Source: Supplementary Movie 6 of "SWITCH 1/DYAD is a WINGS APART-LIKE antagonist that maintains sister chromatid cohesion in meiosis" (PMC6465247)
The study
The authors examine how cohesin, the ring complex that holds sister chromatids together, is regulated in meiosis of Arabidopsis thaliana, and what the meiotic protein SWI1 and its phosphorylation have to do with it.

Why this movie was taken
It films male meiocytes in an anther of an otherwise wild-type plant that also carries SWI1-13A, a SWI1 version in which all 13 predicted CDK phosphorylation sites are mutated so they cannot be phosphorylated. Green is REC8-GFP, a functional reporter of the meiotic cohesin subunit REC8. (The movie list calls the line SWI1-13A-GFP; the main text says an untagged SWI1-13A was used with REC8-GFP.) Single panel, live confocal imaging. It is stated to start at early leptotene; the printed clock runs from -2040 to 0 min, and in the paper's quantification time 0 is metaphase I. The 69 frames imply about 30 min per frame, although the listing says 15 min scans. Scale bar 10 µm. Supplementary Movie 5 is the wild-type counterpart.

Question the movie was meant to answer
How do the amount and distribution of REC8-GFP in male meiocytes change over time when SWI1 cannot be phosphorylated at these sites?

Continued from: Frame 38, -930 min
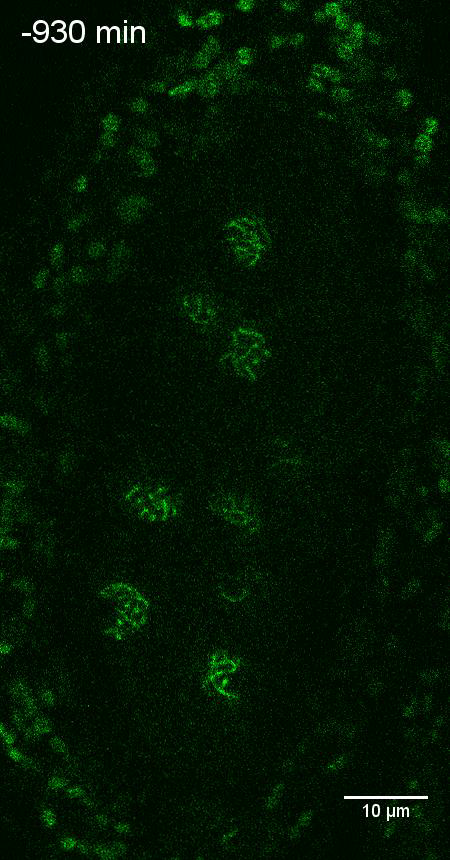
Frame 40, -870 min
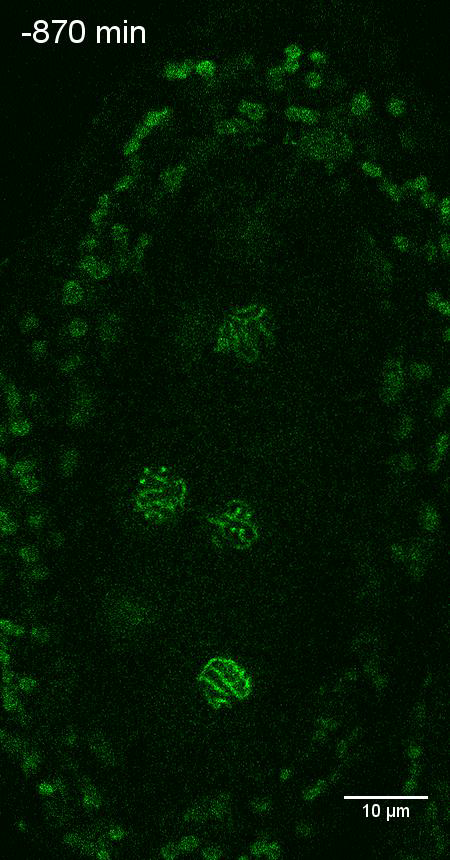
The meiocytes keep REC8 on increasingly distinct axes, consistent with zygotene passing toward pachytene. The basal nucleus shows this best: its short, roughly parallel bars at -900 min are replaced by long, thick threads crossing a round nucleus at -870 min, with another following the nuclear edge. The threads may be synapsed homologues, but REC8 marks paired and unpaired axes alike and this resolution cannot separate them. Bright dots in the two middle nuclei are probably axes cut end-on, not local accumulations of cohesin.

Near the left wall, the crescent-shaped nucleus fills out by -900 min while much of the wall pattern persists, so its chromatin or nucleolus may have moved, or the nucleus shifted slightly in depth. By -870 min the whole wall is rearranged; that nucleus is a haze and the upper ones have faded or vanished, most likely out of focus.

The basal threads are nearly as bright as when axes first became distinct, so the axes still carry abundant cohesin. The nucleus as a whole gives only about two thirds of the signal it had at -1320 min, however, which leaves room for gradual cohesin loss as well as bleaching or a different cut. SWI1-13A's effect on removal is still untested.

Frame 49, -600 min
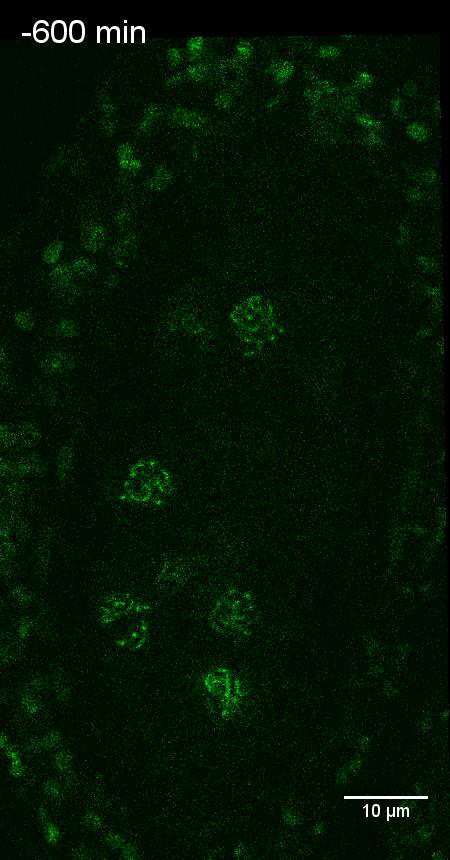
The meiocytes keep REC8 on long, thick axes for these 270 min and have probably reached pachytene. From -840 to -660 min the basal nucleus shows fewer, bolder loops with wide dark gaps, and its neighbours near the left wall and mid-lobe show similar curved threads. Fewer, thicker threads are what synapsis would produce by joining homologous axes, although a section through a nucleus also changes how many are cut. Bright dots at the nuclear edge, clearest in the basal nucleus at -840 and -720 min, may be thread ends at the envelope or axes turning end-on.

The nucleus near the left wall comes into focus, vanishes and returns by -600 min, when a gap, probably the nucleolus, splits its threads into two groups. Its return intact shows that disappearance is not cohesin loss.

REC8 looks somewhat dimmer and more broken at -600 min, but the wall plastids dim too, so depth or bleaching could explain this. Selective cohesin removal is not demonstrated, and without the wild type, persistence cannot yet be credited to SWI1-13A.

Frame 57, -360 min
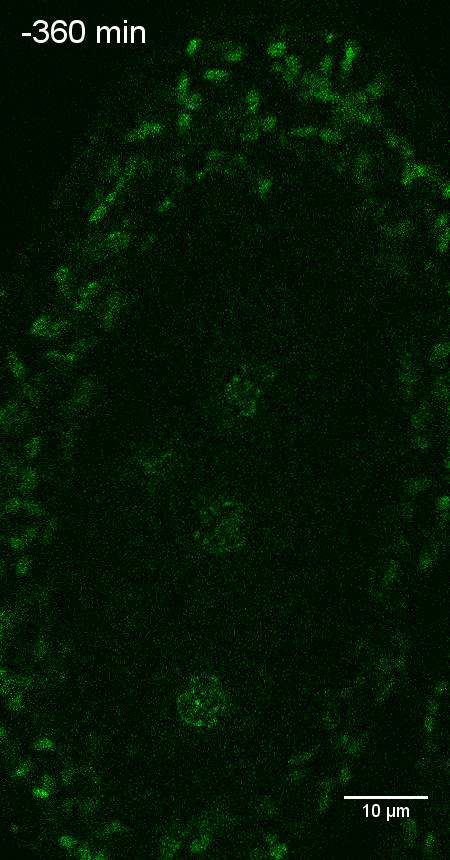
The meiocytes are probably moving through pachytene toward diplotene, and REC8 has become weaker and finer in every nucleus in view. Much of the drop comes at once, in the 30 min after -570 min, when the section shifts and the wall plastids dim too, so part of it is optical. By -480 min the plastids have largely recovered but the nuclei have not: the left middle nucleus, about a quarter weaker after the step, then stays level until -420 min. Earlier dimming left some nuclei bright; this time none stays so. Deeper sectioning and GFP bleaching, which plastid autofluorescence may not report, remain possible.

The decline fits WAPL opening cohesin rings before separase acts, and it is incomplete. At -360 min the basal nucleus is back in focus with about three quarters of its -600 min signal, in a round, fine mesh with a few bright dots. Wild-type meiocytes also dim at this stage as cohesin removal begins (PMC6559805), and those in the wild-type movies keep a similar fraction of their peak at -360 min, so no extra retention through SWI1-13A is evident yet.

The nucleolar gap clear in an upper nucleus at -510 min is filled by -480 min, probably because the cut now misses the nucleolus. By -360 min the anther has shifted, so individual nuclei cannot be matched confidently.

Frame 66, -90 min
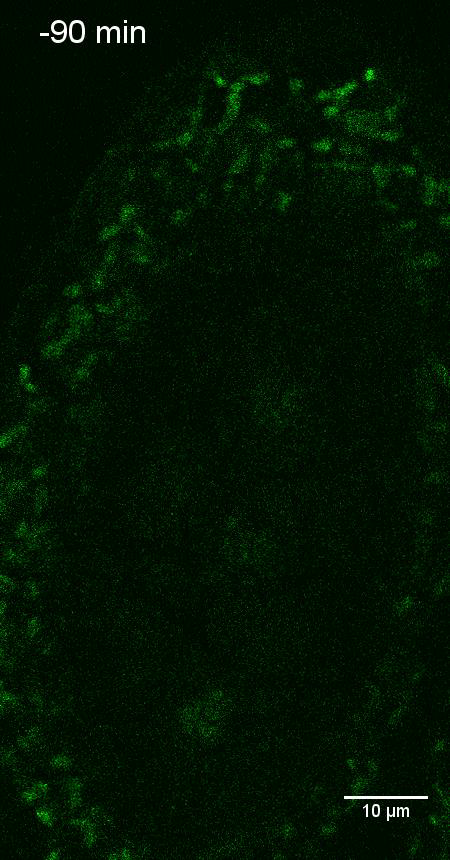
The meiocytes are probably passing through diplotene toward diakinesis, with REC8 down to a faint residue and its fine axis pattern lost. The wall and the three central nuclei return near their -360 min arrangement by -120 to -90 min, allowing a fairer comparison. Each of those nuclei now gives about half the signal it had: the upper and middle ones are hazes and the basal one an irregular, coarse patch without followable threads. Most of the fall comes between -330 and -270 min. Nuclei cut in another section then stay dim but fairly level to -180 min, apart from the basal one, which fades further and is steady again from -150 min. The wall plastids stay bright, so section change is a poorer explanation, though GFP bleaching is not excluded.

This supports cohesin removal before metaphase I, probably by WAPL, since separase normally acts later. Axis disassembly or diplotene chromatin loosening could also spread the remaining REC8; wild-type meiocytes likewise pass through a faint, diffuse REC8 state before compact chromosomes appear (PMC6559805). No compact bivalents are resolved, so diakinesis is inferred from the clock. SWI1-13A clearly does not keep REC8 at its early level. The residue here is about 13-15% of each nucleus's peak, against some 6-7% in the two wild-type movies at -90 min, which hints at extra retention but rests on one anther and single sections.

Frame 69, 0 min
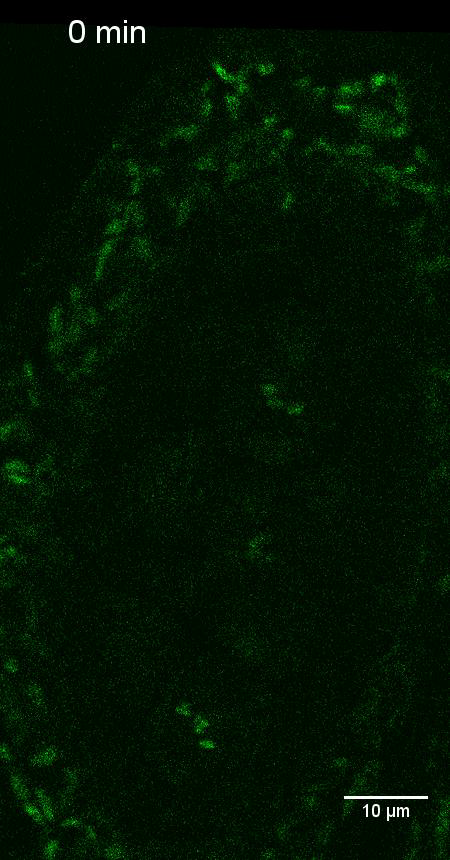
The meiocytes have reached metaphase I and condensed their chromosomes into compact bivalents that still carry REC8. At -60 min the basal nucleus is a grainy patch, and at -30 min, in a somewhat different section, the nuclei are only hazes. By 0 min two cells each show bright bodies in a row about 4-5 µm long, with a fainter cluster between them. Compaction and alignment thus become visible within the last 30 min, probably with nuclear envelope breakdown and spindle assembly, neither of which is labelled. The bodies resemble wall plastids in size, but they appear where the nuclei lay and form rows, which favours bivalents. Arabidopsis has five; this section resolves about three.

The brightening reflects REC8 packed into less volume, not new loading: the basal cell's total signal at 0 min is no higher than at -60 min. My "faint residue" therefore partly reflected dilution across the nucleus. Retained cohesin would hold bivalents together under spindle tension until separase acts. Compact REC8 dots are also normal in wild-type metaphase I (PMC6559805) and appear at 0 min in the wild-type movies, so their presence alone says nothing about SWI1-13A. Here the brightest spot reaches about 60% of its cell's prophase peak, against at most about a third in wild type, which would fit some protection of cohesin from WAPL, but two or three cells in one anther cannot establish it.

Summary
Cohesin rings containing REC8 hold sister chromatids together and help build the meiotic chromosome axes. SWI1 is thought to protect them from WAPL until CDK phosphorylation ends that protection. Here REC8 begins as a grainy nuclear signal around the nucleolus (-2040 min) and accumulates until about -1560 min, when the brightest nucleus is roughly twice as dense; meanwhile notched nuclei indicate that nucleoli reach the nuclear edge by about -1860 to -1680 min. REC8 gathers into short strands from about -1380 min and long axes by -1140 to -1080 min, probably late leptotene to zygotene. Bold, widely spaced threads at -840 to -570 min suggest pachytene, though synapsis is not resolved. The signal slips slowly from about -1230 min, drops more sharply after -570 and again after -330 min, and leaves unthreaded hazes by -90 min, consistent with cohesin removal, axis disassembly, or both. At 0 min REC8 marks compact bodies, most likely metaphase I bivalents, in at least two cells. SWI1-13A therefore does not visibly block axis formation or chromosome compaction. Much of the nucleus-to-nucleus brightness change reflects shifting depth.

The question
The movie answers it partly. The distribution is clear: diffuse nuclear REC8 (-2040, -1560 min), forming strands (-1230 min), long axes (-930 min), then compact chromosomes (0 min). The amount rises in leptotene, then declines through prophase even though wall plastids stay bright; bleaching and section depth are not excluded. The wild-type movies follow the same course, including the early rise, the late haze and compact REC8 at metaphase I, as described for wild-type REC8 in other work (PMC6559805). The difference is therefore one of degree. At -360 min the fraction of peak kept is similar. At -90 min the best nuclei here keep about 13-15%, against 6-7% in wild type, and the brightest metaphase body is relatively brighter. This leans toward cohesin protection by unphosphorylatable SWI1, but it is far weaker than in the *wapl1 wapl2* movie, where about two thirds remain at -90 min. Single anthers cut in single sections cannot settle it; whole-nucleus quantification would.

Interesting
1. Nucleoli reach the nuclear edge before axes are resolved, and their notches face different directions and sometimes change side. Nucleoli may slide along the envelope, or nuclei turn. I am fairly confident of the edge position, less of either movement, because the section shifts; in zygotene and pachytene, Arabidopsis chromosomes were found to move without nuclear rotation (PMC11252379). Fast three-dimensional imaging with nucleolar and envelope markers, with and without cytoskeletal inhibitors, would test this.

2. Long axes precede metaphase I by about 19 h here but by only about 14 h in the wild-type movie. SWI1-13A might slow late prophase, for example if cohesin removal helps set its pace, or this anther may simply have been slower. The times are clear, the cause is a guess. Timing many anthers of both genotypes would test it.

3. REC8 declines before metaphase I despite SWI1-13A, and its threads become haze before bivalents appear. Some cohesin might escape SWI1-13A's protection, perhaps because the plants also carry normal SWI1, which can still be phosphorylated, or axes may simply loosen. The haze is convincing, real loss only moderately so. Volumetric imaging of REC8 with an axis marker, a bleaching control, and SWI1-13A in a *swi1* background would separate these.

